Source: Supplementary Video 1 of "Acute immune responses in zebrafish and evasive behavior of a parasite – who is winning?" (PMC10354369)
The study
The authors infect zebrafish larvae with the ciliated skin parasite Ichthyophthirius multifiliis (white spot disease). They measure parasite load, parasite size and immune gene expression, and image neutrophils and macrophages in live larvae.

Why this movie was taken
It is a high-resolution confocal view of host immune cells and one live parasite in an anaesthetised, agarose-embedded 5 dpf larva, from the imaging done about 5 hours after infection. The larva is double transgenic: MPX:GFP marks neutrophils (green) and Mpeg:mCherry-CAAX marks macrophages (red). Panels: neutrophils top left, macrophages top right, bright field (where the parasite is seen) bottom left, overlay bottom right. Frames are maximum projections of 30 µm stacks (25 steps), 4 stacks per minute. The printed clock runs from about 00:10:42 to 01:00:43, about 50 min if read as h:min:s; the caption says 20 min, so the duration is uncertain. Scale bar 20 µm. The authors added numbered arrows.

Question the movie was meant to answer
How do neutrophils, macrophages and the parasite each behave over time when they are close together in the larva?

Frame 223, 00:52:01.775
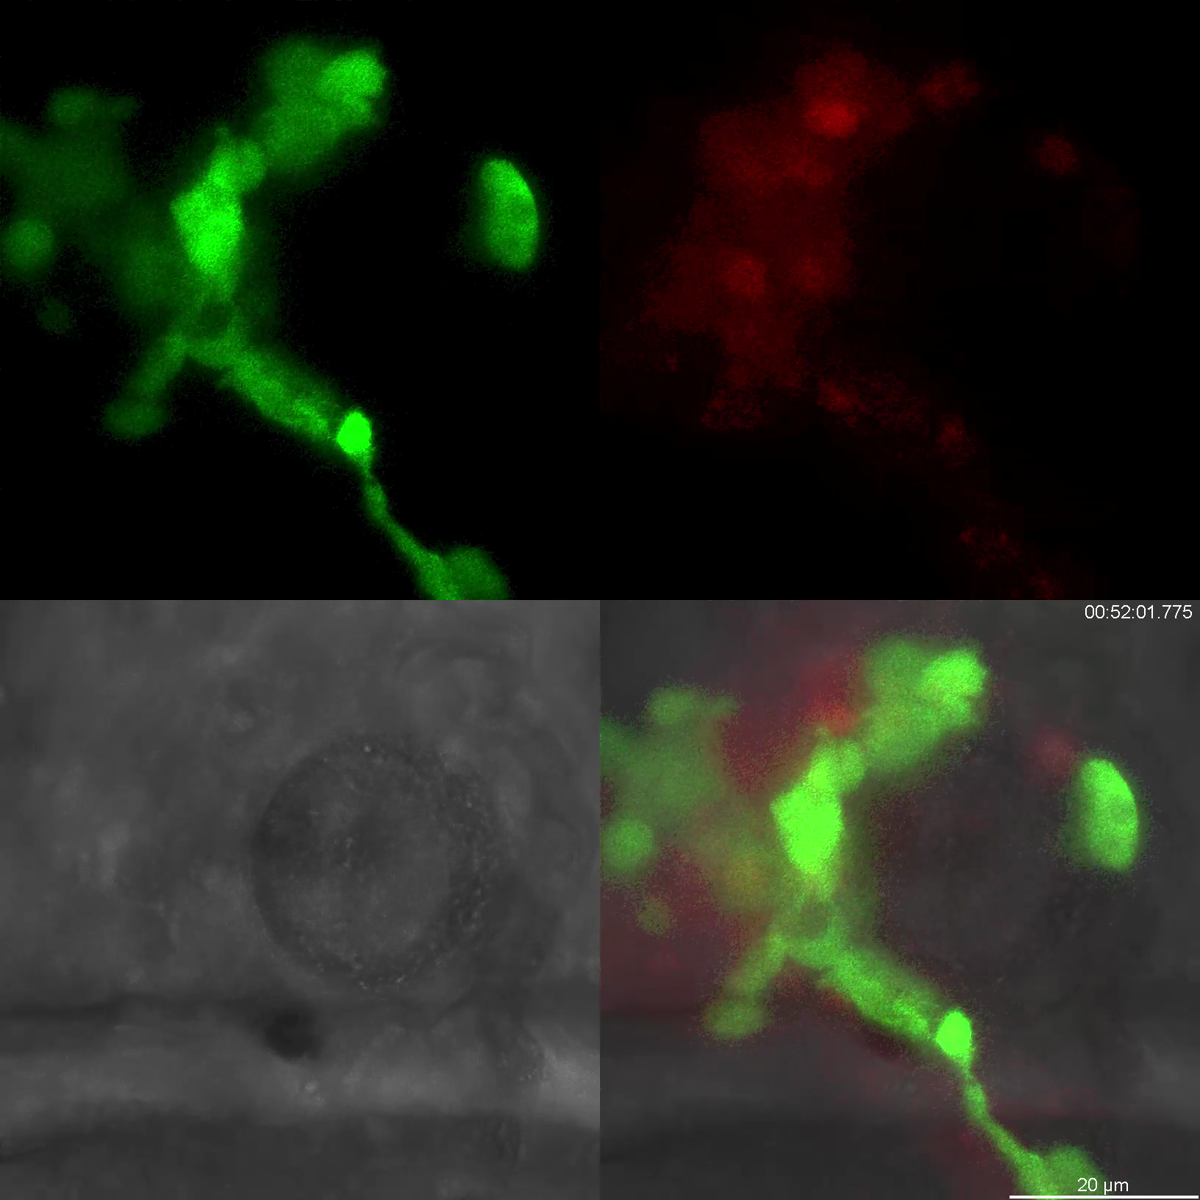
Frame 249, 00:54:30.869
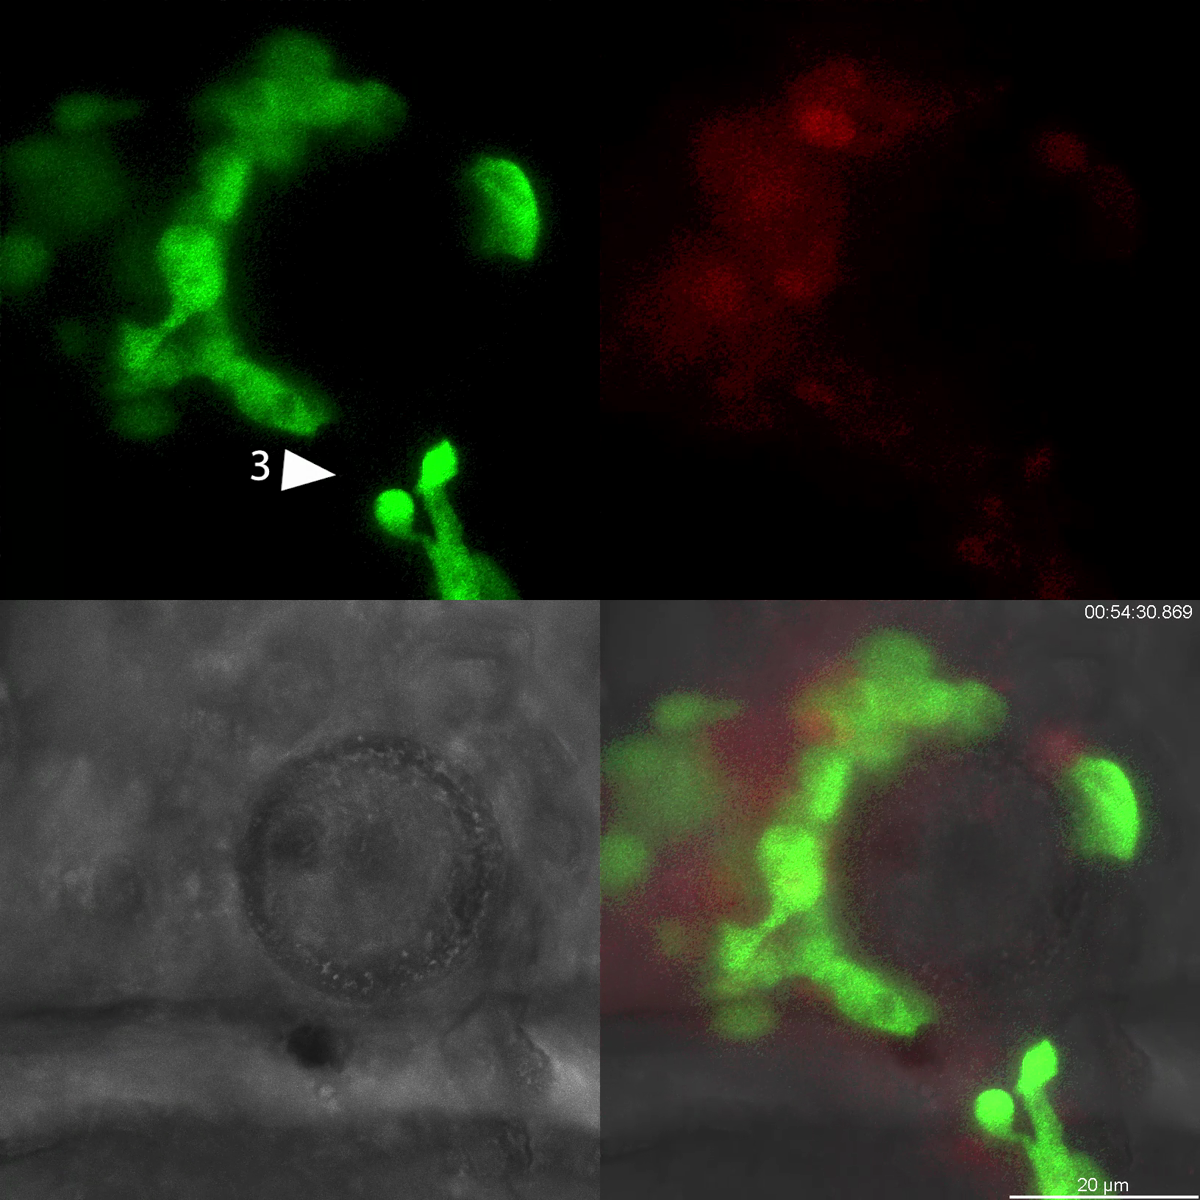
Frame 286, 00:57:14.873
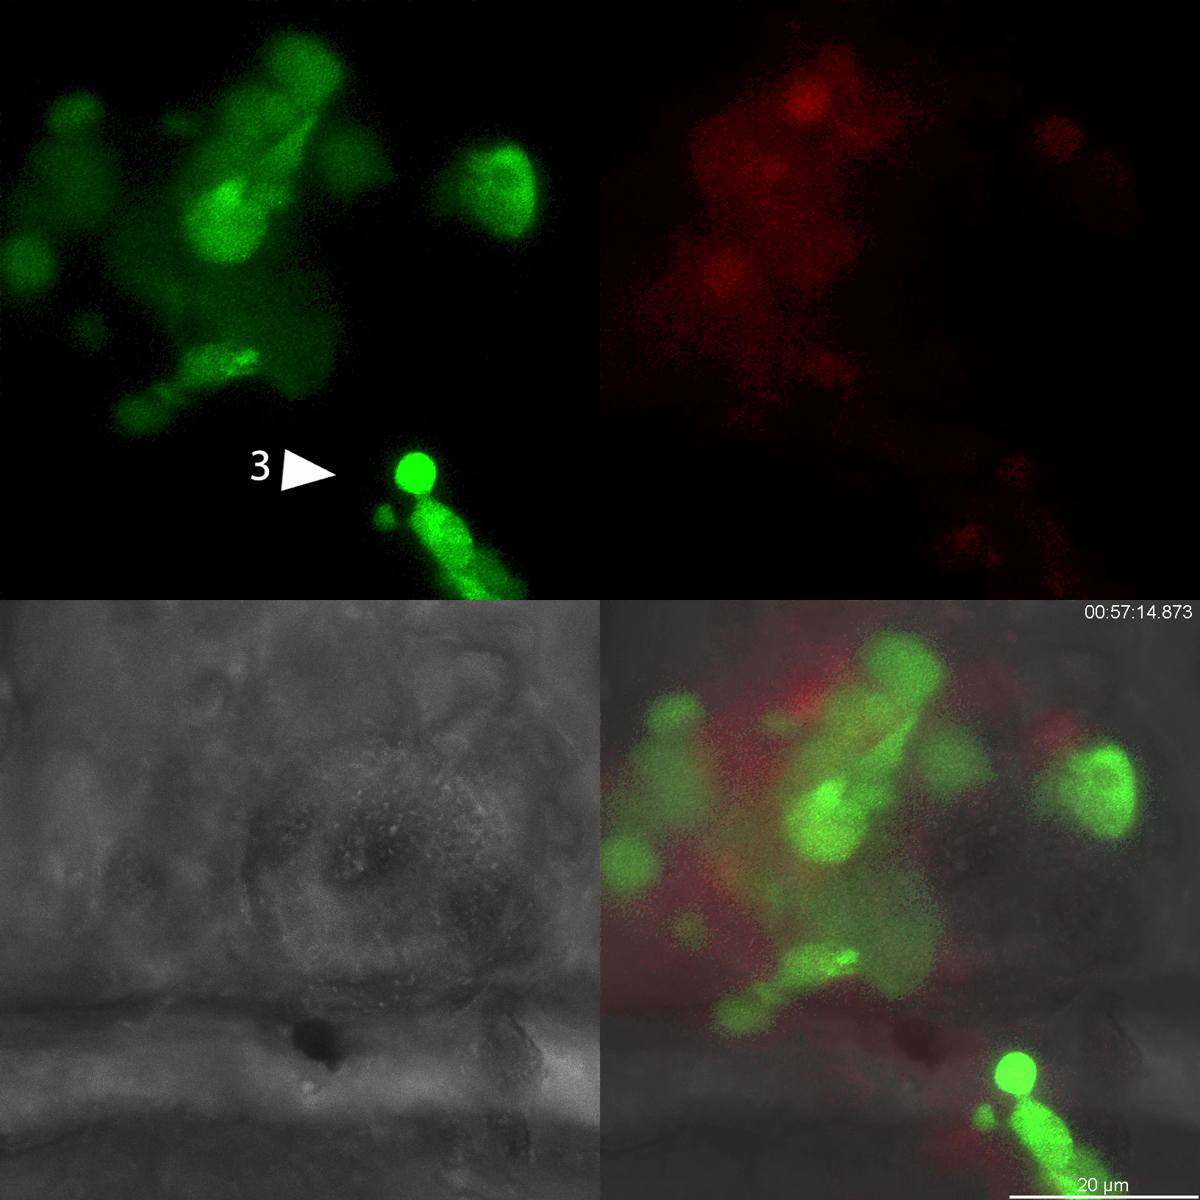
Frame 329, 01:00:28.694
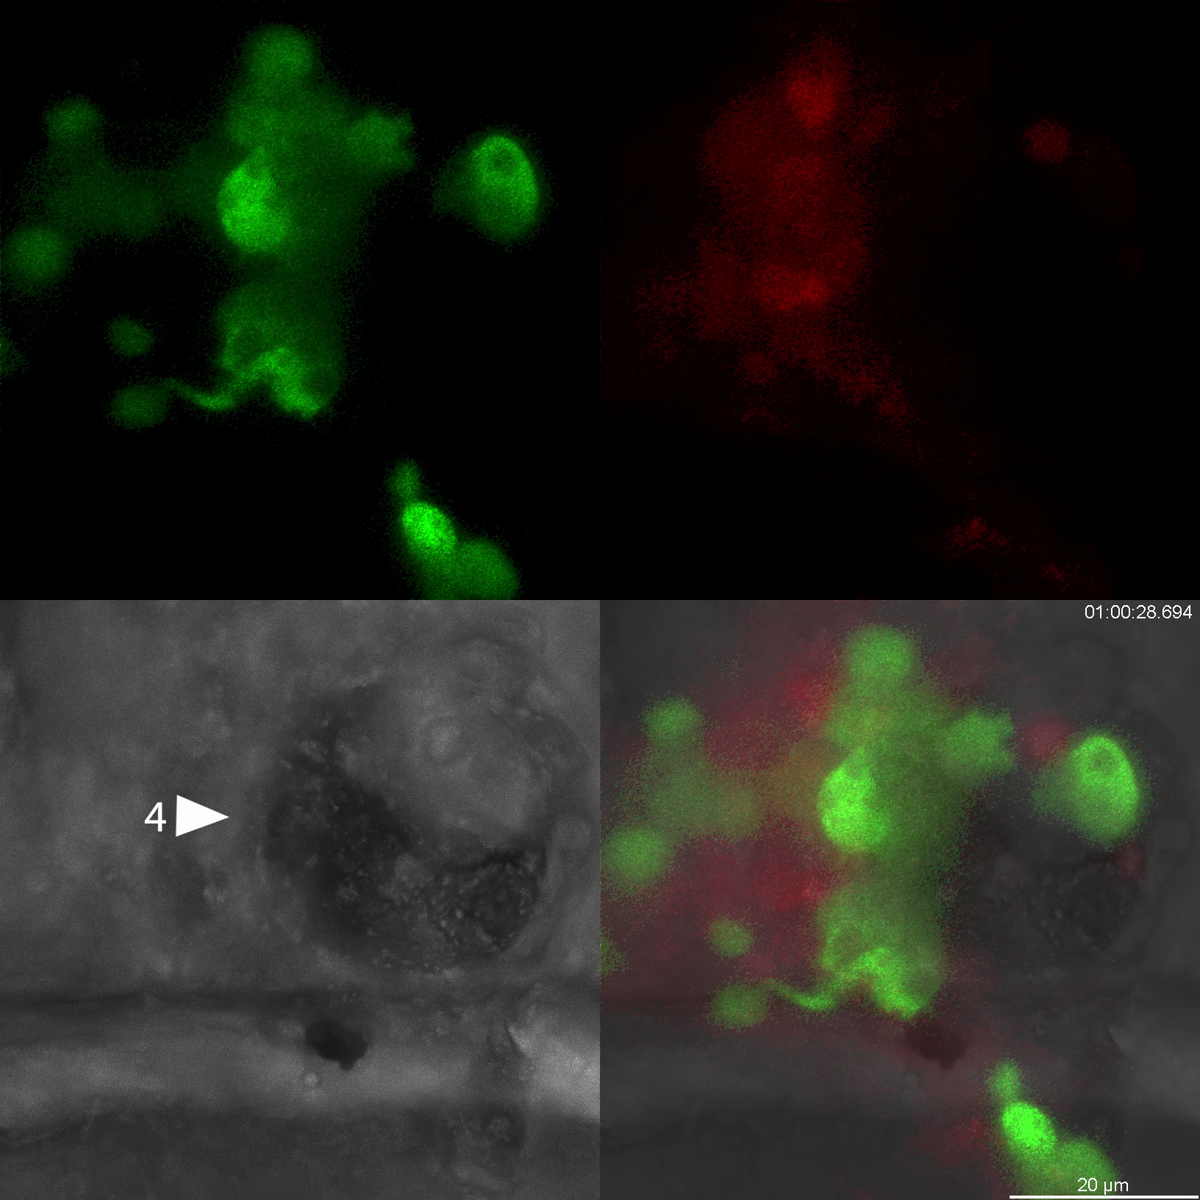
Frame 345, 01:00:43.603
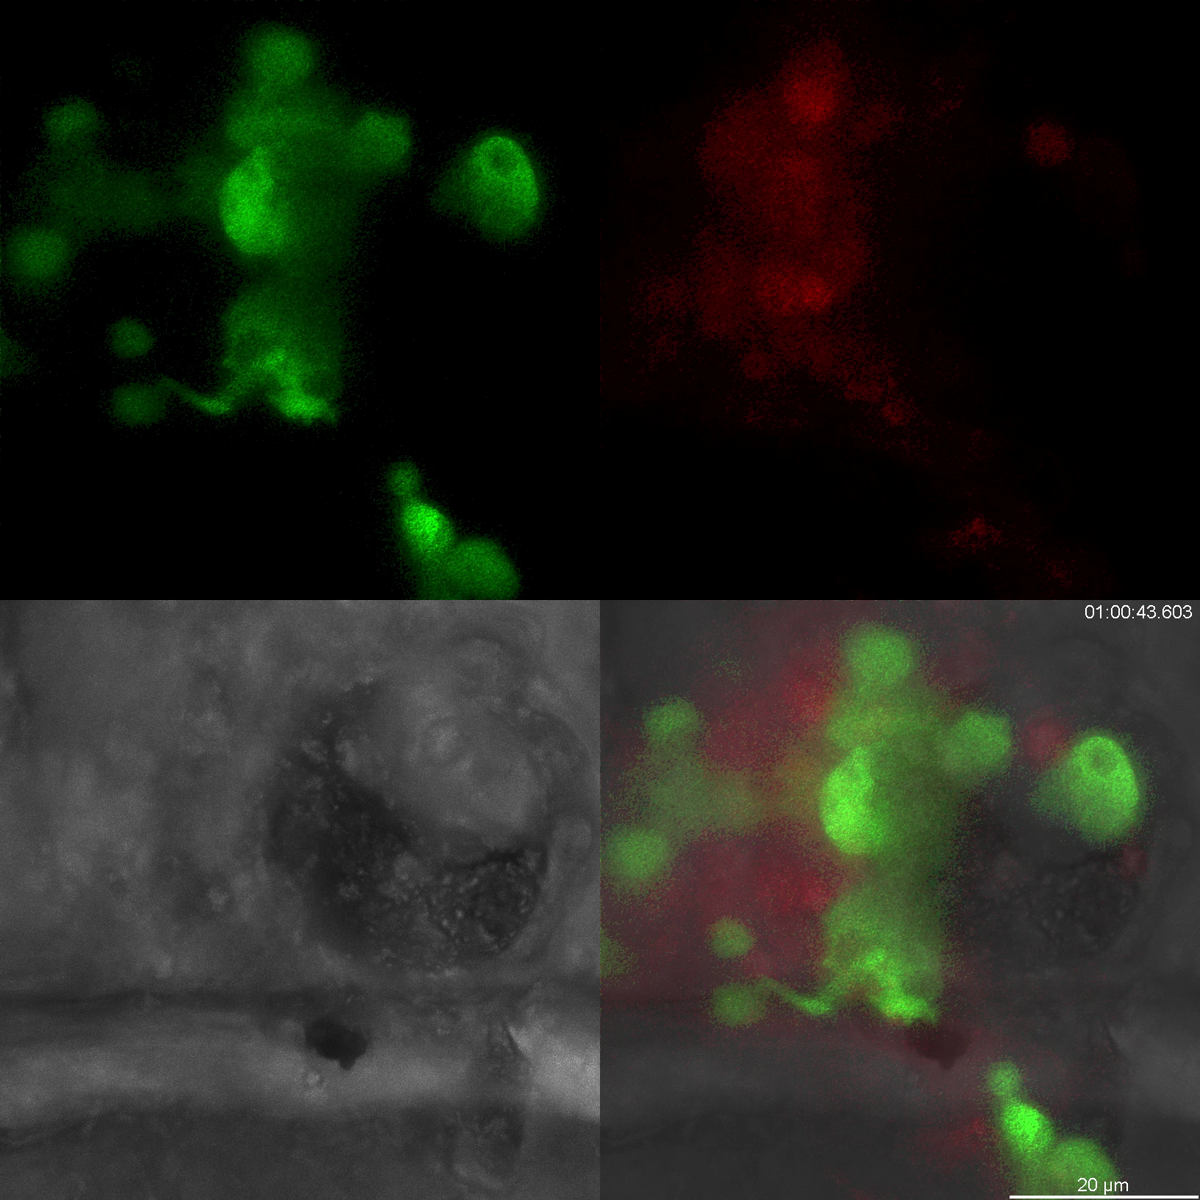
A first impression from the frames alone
The parasite changes from a granular disc to a dark crescent around a pale area, then stops moving. Seen: between about 57:30 and 58:30 a pale, smooth area replaces part of the granular disc, while nearby pigment stays in focus. Granules then slow from about 59:00 and keep a fixed pattern by 01:00:13. Inference: ciliary rotation stopped, possibly after injury, indentation by host cells, or entrapment. A natural pause, tilting under overlying cells, or a swelling contractile vacuole could also explain parts of it. Held video frames do not explain it, because the printed clock advances. No rupture is seen and death is not shown.

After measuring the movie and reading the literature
A spinning fish parasite deforms, then stops turning
In one filmed white-spot parasite, the body turns into a dark crescent around a pale area and within about two minutes its ceaseless movement stops, which the authors had already marked as its death.

Neither death nor its cause can be tested here: there is no viability marker, no follow-up, and no larva without phagocytes under the same lasers. What can be tested is whether the parasite changed and stopped, and it did.

Bright-field stacks were aligned on host tissue and each was compared with the next. In 176 of 176 pairs before frame 288 the granules of the parasite were unrelated from one stack to the next (mean r 0.08, maximum 0.21), while host tissue scored about 0.8. That fits a ciliate that never rests. In the last two minutes its score rose from 0.10 at 58:44 to 0.56 at 59:14 and 0.87 at 01:00:43, equal to host tissue. Frames 334-364 are a held image, so near-complete stillness was filmed for under a minute.

The change of appearance came first. The coarse pattern broke between 57:59 and 58:14 (r 0.51, then -0.04, the lowest of the movie) and was settled from 58:44, leaving a dark crescent around a pale area. Host texture held, so refocusing does not explain it. No labelled macrophage filled the pale area, and the neutrophil beside it was already there.

A check of the whole movie weakens any claim that this appearance is by itself a sign of death. The parasite abruptly darkened and looked smaller twice before, at frames 62-63 and 144-147, and kept moving; at frame 59 it already had a pale part beside a darker one. Asymmetry and contrast were also larger earlier. Only the concave crescent, judged by eye, and the measured stillness are unique to the end.

Terminal injury or death remains the best reading, about 65%. A temporary arrest is possible. Killing by neutrophils and macrophages is untested. All four parasites in Videos 2 and 3 vary more than host tissue, but one only weakly, and magnification is low.

The source paper already reports the event: the caption says that the parasite dies at arrow 4, the Discussion says that rotation stops when parasites are killed, citing this movie, and the Results say that killing was seen at least twice and filmed once. Seven figures were looked at and none shows the stop. Searches found no other filmed stop; the two related papers opened describe neutrophil gathering, continuous rotation and immobilisation by immune fish.

The result is an ordinary confirmation of an event the authors labelled. What is added is its timing and the warning that similar darkening was survived twice.

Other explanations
Percentages for 1 and 5 compete with death; 2-4 concern cause or the pale area and can coexist with it. 
1. Live parasite, temporary arrest or contraction (about 20%): earlier shape and brightness jumps were survived and the movie ends early; against, movement never paused in those jumps (0 of 176 pairs). 
2. Damage by laser, anaesthetic or embedding as main cause (about 30%): 50 min by the printed clock; no control. A different parasite was followed 8 h unchanged, apparently by low-magnification imaging. 
3. Host cell pressing in or covering (about 10%): the round neutrophil at upper right was already in place. Red in the pale area is 0.5-1.4 counts at 300-334, so no labelled macrophage fills it; green is about 11-15, but was 9-11 just before, so weak spill or a thin process is possible. An unlabelled cell is not excluded. 
4. Swollen contractile vacuole or failed water balance as the pale area (about 20%): it persists over 2 min, unlike a normal pulse; the pale part at frame 59 shows that pale areas can also occur in a moving parasite. 
5. Tilt or focus alone (about 5%): host texture holds at 0.75-0.87; tilt could change the view but not still the granules. 
6. Frozen video: excluded to frame 334, true for 334-364.

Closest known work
Nearest: PMC10354369 (the source, opened): same event, called death with rotation stopping. Left as new: only numbers and the sequence, in one parasite. PMC6133357 (opened at passages): neutrophils gather at I. multifiliis in zebrafish and parasites in immune fish are killed or leave within hours; no filmed stop in the passages read. PMC7507210 (opened at passages): trophont rotates continuously, substances from immune fish immobilise theronts; concerns immune fish, not a trophont in a naive larva. PMC13024472 (not opened, abstract start): drug-treated Cryptocaryon dies with vacuolization and ciliary detachment; different ciliate and cause.

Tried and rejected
Rotation of the pale sector with the parasite: bright direction 181 deg at 297 and 19 deg at 300, best polar match only r 0.45, so not claimed. Rotation speed: unusable at 15 s per stack. Thresholded pale fraction: the intact disc passes too. Darkening as a sign of death: rejected, since it happened twice before. Light-dark asymmetry and coarse contrast: exceeded earlier in the movie. Focus break at 176-177 is unrelated. Left host control in a check was contaminated by arrow 4 and replaced in a check.

